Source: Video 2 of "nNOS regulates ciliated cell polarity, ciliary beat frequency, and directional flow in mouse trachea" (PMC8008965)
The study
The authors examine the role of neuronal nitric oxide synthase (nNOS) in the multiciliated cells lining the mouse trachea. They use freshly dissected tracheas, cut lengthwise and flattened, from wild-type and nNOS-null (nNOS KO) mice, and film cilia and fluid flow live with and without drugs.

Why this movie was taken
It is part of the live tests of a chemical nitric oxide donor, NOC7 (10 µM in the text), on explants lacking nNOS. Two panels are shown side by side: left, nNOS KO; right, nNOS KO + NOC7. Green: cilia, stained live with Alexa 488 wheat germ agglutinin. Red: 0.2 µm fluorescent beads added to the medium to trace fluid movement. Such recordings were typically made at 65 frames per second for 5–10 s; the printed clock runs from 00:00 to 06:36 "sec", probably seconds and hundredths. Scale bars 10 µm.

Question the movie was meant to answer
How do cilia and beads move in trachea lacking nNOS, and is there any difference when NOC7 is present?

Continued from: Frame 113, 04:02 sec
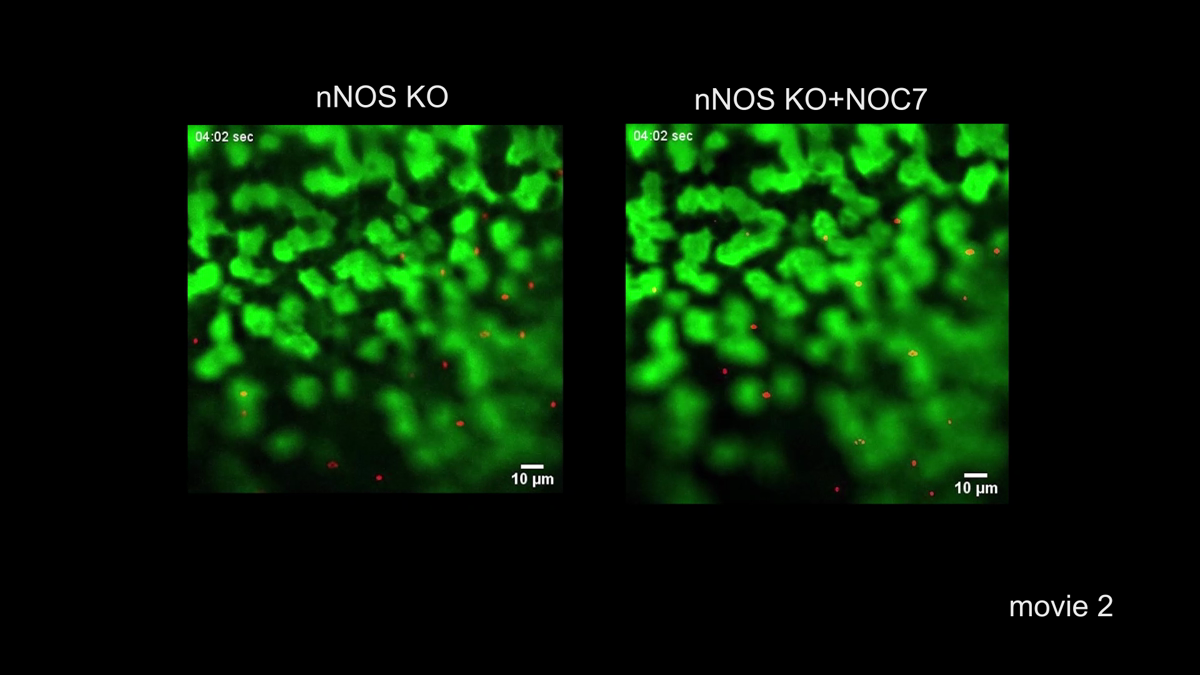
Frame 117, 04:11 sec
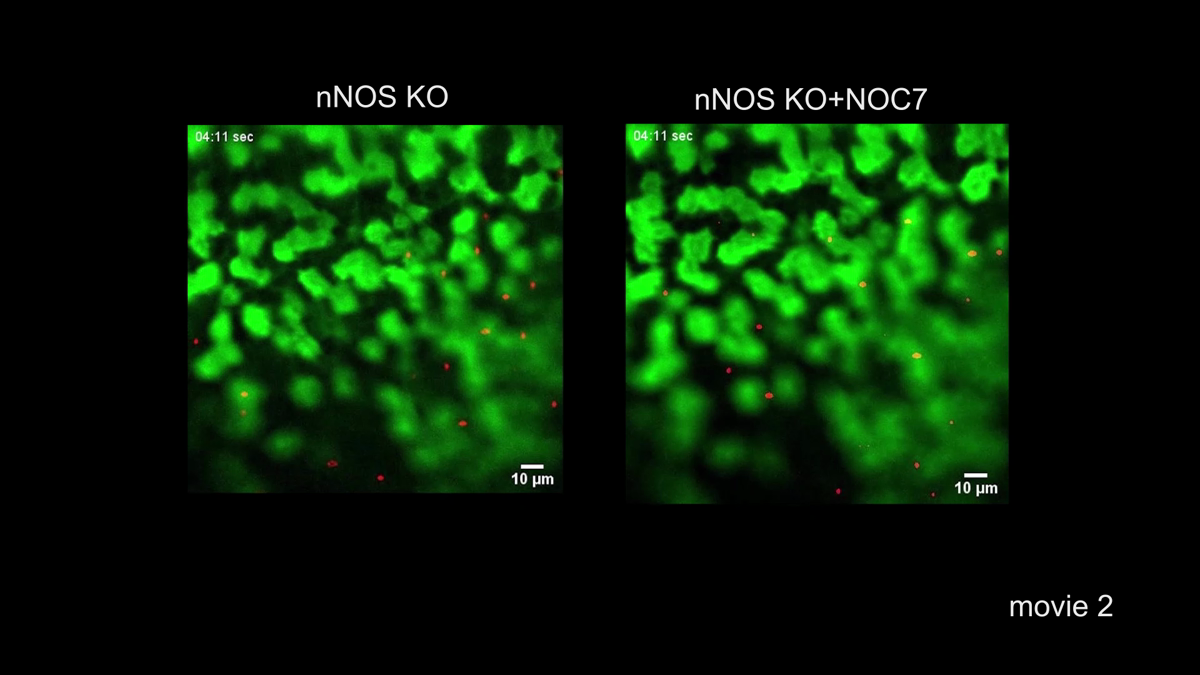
Cilia supplied with NO keep most beads creeping forward over the nNOS-null epithelium, and the larger moves come as abrupt local steps. With NOC7, most beads over or beside the tufts advance about 1.5 to 3 µm in the shared direction. Two cover about 5 µm. One moves slowly, then takes a step of roughly 3 µm at the end as it meets a blurred tuft. The other steps a similar distance off the edge of a sharp tuft, then slows in the gap beyond. This fits cilia pushing unevenly from cell to cell, though a change in bead height or release from brief contact could do the same.

Without donor, most beads shift 1 µm or less, and two over one tuft stay put. The exception, at about 2.5 µm, is again beside the central tufts.

Tuft outlines change in both panels, including one treated tuft that becomes rounder, consistent with beating in both. The interval spans less than one beat of most tufts in either panel, so outline change cannot rank the conditions here; bead transport still favours NOC7.

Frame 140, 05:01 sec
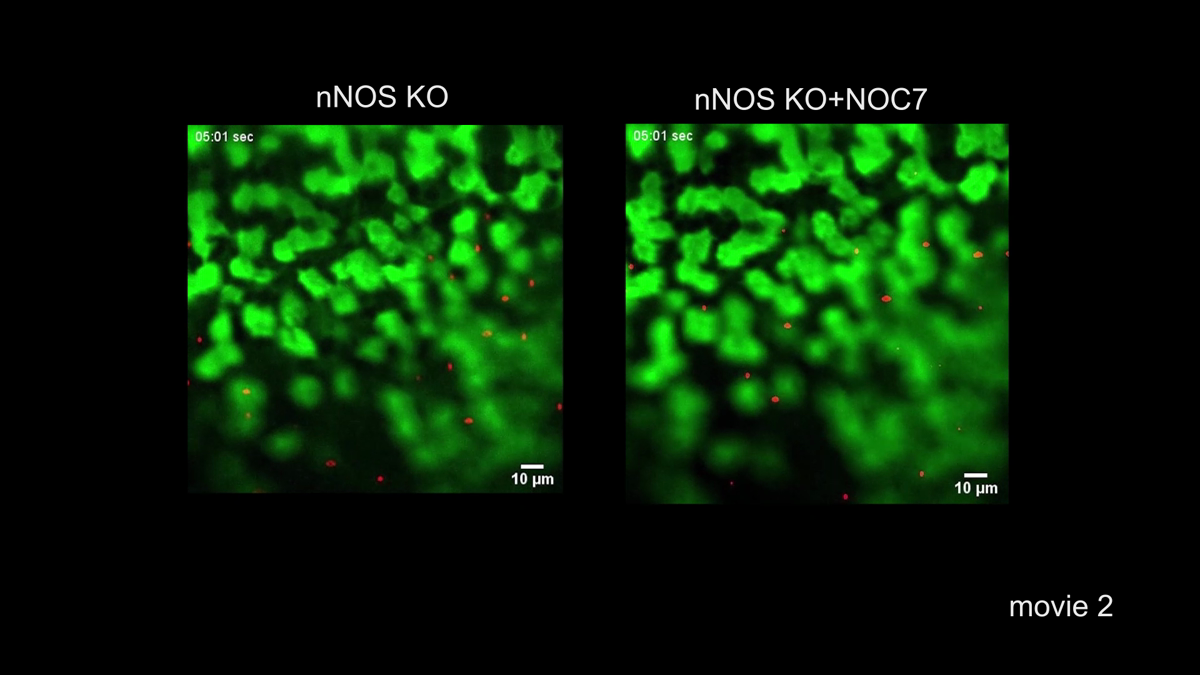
With NOC7, the nNOS-null cilia carry fluid over long stretches of epithelium. Several beads travel about 12 to 13 µm over or between the sharper tufts, at a fairly even pace where I can follow them, so the abrupt steps noted last time are not the main mode of transport. Over blurred tissue, treated beads mostly cover 4 to 10 µm. One dims markedly as it advances about 10 µm, probably because it leaves the focal plane, which supports height changes as a source of uneven bead speed. Two others gain only about 3 µm.

Without donor, most beads move 3 µm or less. The exception again lies beside the small central tufts, advancing nearly 10 µm in uneven steps while a neighbour covers about 4 µm. Those cilia evidently sustain a local current.

Farther away, an untreated tuft shifts between ring-like and elongated outlines, consistent with active cilia. Typical treated tufts go through about three outline cycles here and untreated ones about two, with the slowest untreated tufts completing less than one. NO therefore speeds up existing beating rather than restarting immobile cilia.

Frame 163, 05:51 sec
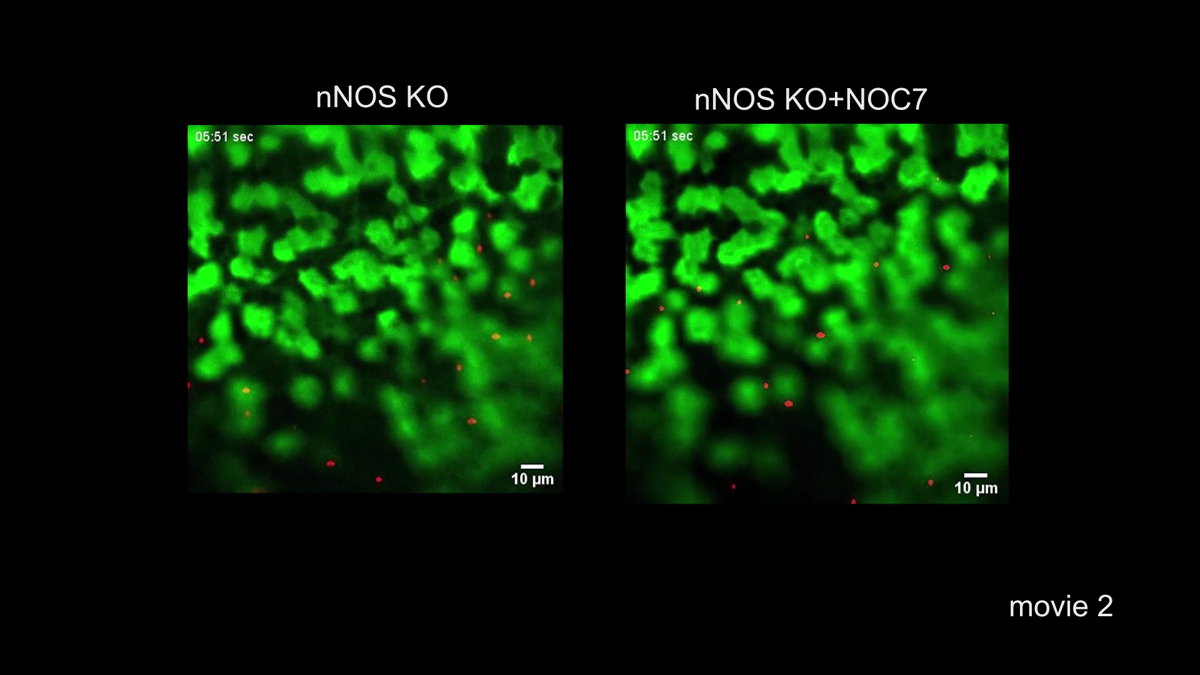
The nNOS-null cilia move fluid over a broad area without donor, but NOC7 makes typical transport several times faster. With donor, the clearest beads over or between sharp tufts advance about 9 to 15 µm, while most over blurred tissue cover 4 to 8 µm. One bead near the far edge gains under 2 µm. The median is about 9 µm against little more than 1 µm without donor. New beads enter from the upstream edge, so the current probably extends beyond this patch.

Without donor, the bead beside the small central tufts advances only about 4.5 µm, gradually and without a jump. Two beads over or beside blurred tissue cover about 4 µm, so untreated flow is not confined to the central tufts. Many others move 2 µm or less, and two above one distant tuft stay put, jiggling about as much as beads that drift, so they need not be stuck.

One untreated tuft alternates twice between a broad outline and a compact, hooked one, with about 29 clock counts per cycle: slow, regular beating near 2 per second if the counts are 65ths. Donor-treated tufts mostly cycle about twice as fast. NO therefore boosts an existing beat that already drives fluid in the same general direction.

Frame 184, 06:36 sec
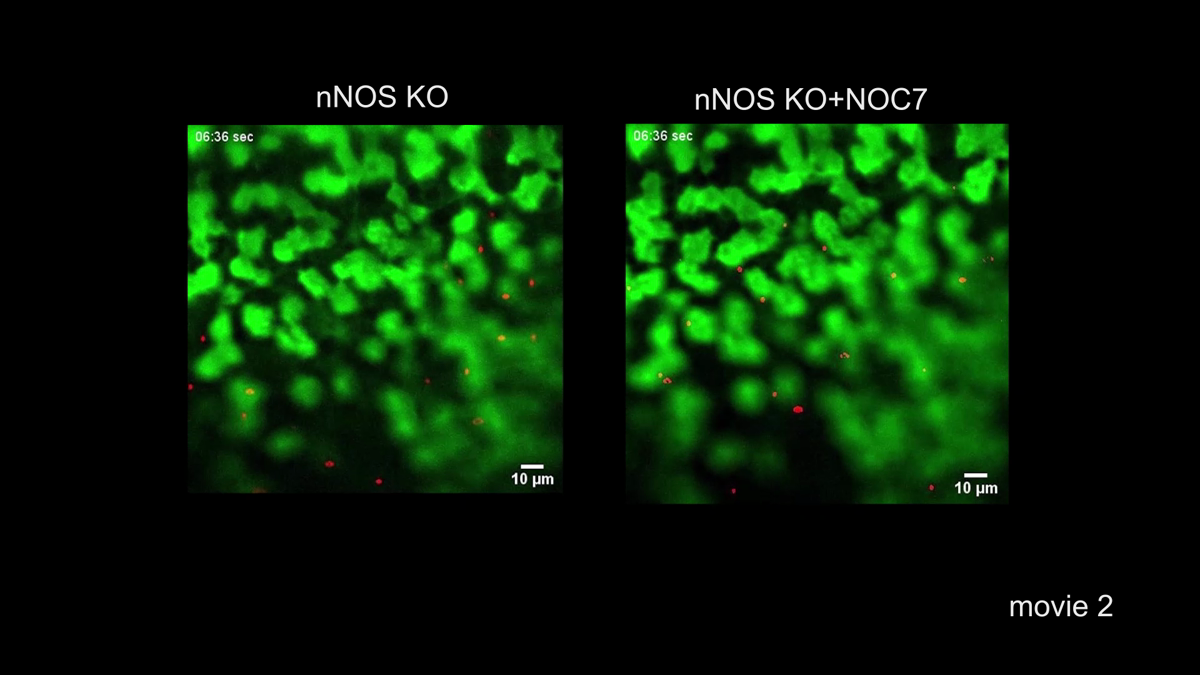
The nNOS-null cilia end the recording as they began: active without donor, but beating faster and moving fluid about six times farther with NOC7, by median. Most treated beads advance about 5 to 14 µm, and new ones keep arriving from upstream, so the flow remains sustained. Two beads low in the blurred region manage only about 2 µm, and another near the far edge barely shifts. Without donor, the best beads reach about 3 to 3.5 µm, many cover 1 to 2 µm, and two slip back slightly.

Two untreated tufts about 45 µm apart reshape repeatedly. One returns to its compact, hooked outline just when the other fades, then both reverse. Both cycle about every 13 to 14 movie frames, near 2 per second if the clock counts 65ths, but other untreated tufts run at quite different rates. Similar private rhythms could explain the match without coupling.

Untreated cells therefore retain beating and the general direction of transport, but beat slowly and propel weakly. NO raises beat frequency, perhaps through cGMP. Flow gains more than frequency does, so stroke or coordination may improve as well, though bead height remains uncontrolled.

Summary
The mouse tracheal lining works as a ciliary pump: tufts on multiciliated cells beat and carry the overlying fluid in a shared direction. The nNOS-null tissue starts with abundant tufts in both panels (00:00), whose matching layout shows the same patch with and without NOC7. From 00:49, donor-treated beads outpace untreated ones along roughly the same heading. By 02:29, every treated bead that could be followed has advanced, while several untreated beads barely move. At 02:46–03:04, one treated bead swerves, is swept onto a tuft, slows, then exits along the main current. Transport continues to 06:36, with new treated beads arriving from upstream. Untreated tufts beat throughout, mostly slowly, at rates that differ widely from cell to cell.

The clock most likely counts frames at 65 per second, so the whole record lasts about 6 s. Small reversals of slow beads are within the range of diffusion and need no return flow.

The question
The movie answers it well for this one field. Without nNOS, cilia are present and beating, typically near 2 cycles per second, and beads drift at a median of about 2 µm/s. With NOC7 the typical tuft beats near 4 per second, about twice as fast in 16 of 17 tufts with a clear rhythm in both panels, and the median bead moves about 11 µm/s, five to six times faster, although the ranges overlap. The 00:49, 02:29, 03:47, 05:51 and 06:36 frames show this best; short intervals such as 02:29–02:38 show little contrast. No wild type is shown here; a companion wild-type recording gives tuft cycling near 8 per second, and another group found 8.9 Hz and 39 µm/s in untreated excised mouse trachea (PMC2654158). Bead height, one field and no spent-donor control still limit attribution to NO.

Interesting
Flow rises more than beat frequency. NO may also lengthen the stroke, recruit more cilia or improve coordination; other airway work also finds that transport does not scale linearly with frequency (PMC8538228). Bead depth could inflate the gap, so confidence is moderate. High-speed side views of single cilia, with beads tracked at known heights, would test it.

The net heading is similar with and without donor, with somewhat more scatter without it. Tissue-scale direction may therefore not need ongoing nNOS-derived NO. This does not show that each cell is aligned: the legends of companion movies describe nNOS-null cells with uncoordinated beating that a cGMP analogue speeds up but does not reorient. In one such same-field recording, tuft cycling also became faster with the analogue, which fits NO acting on rate through cGMP. Mapping stroke direction and basal feet cell by cell would test it.

Some untreated beads end within about 2–3 µm of where they began. They jiggle as much as drifting neighbours, so still fluid, perhaps above slow or poorly coordinated cells, is as likely as tethering. Mapping beat rate beneath each bead, and washing or using PEG-coated beads, would separate these.

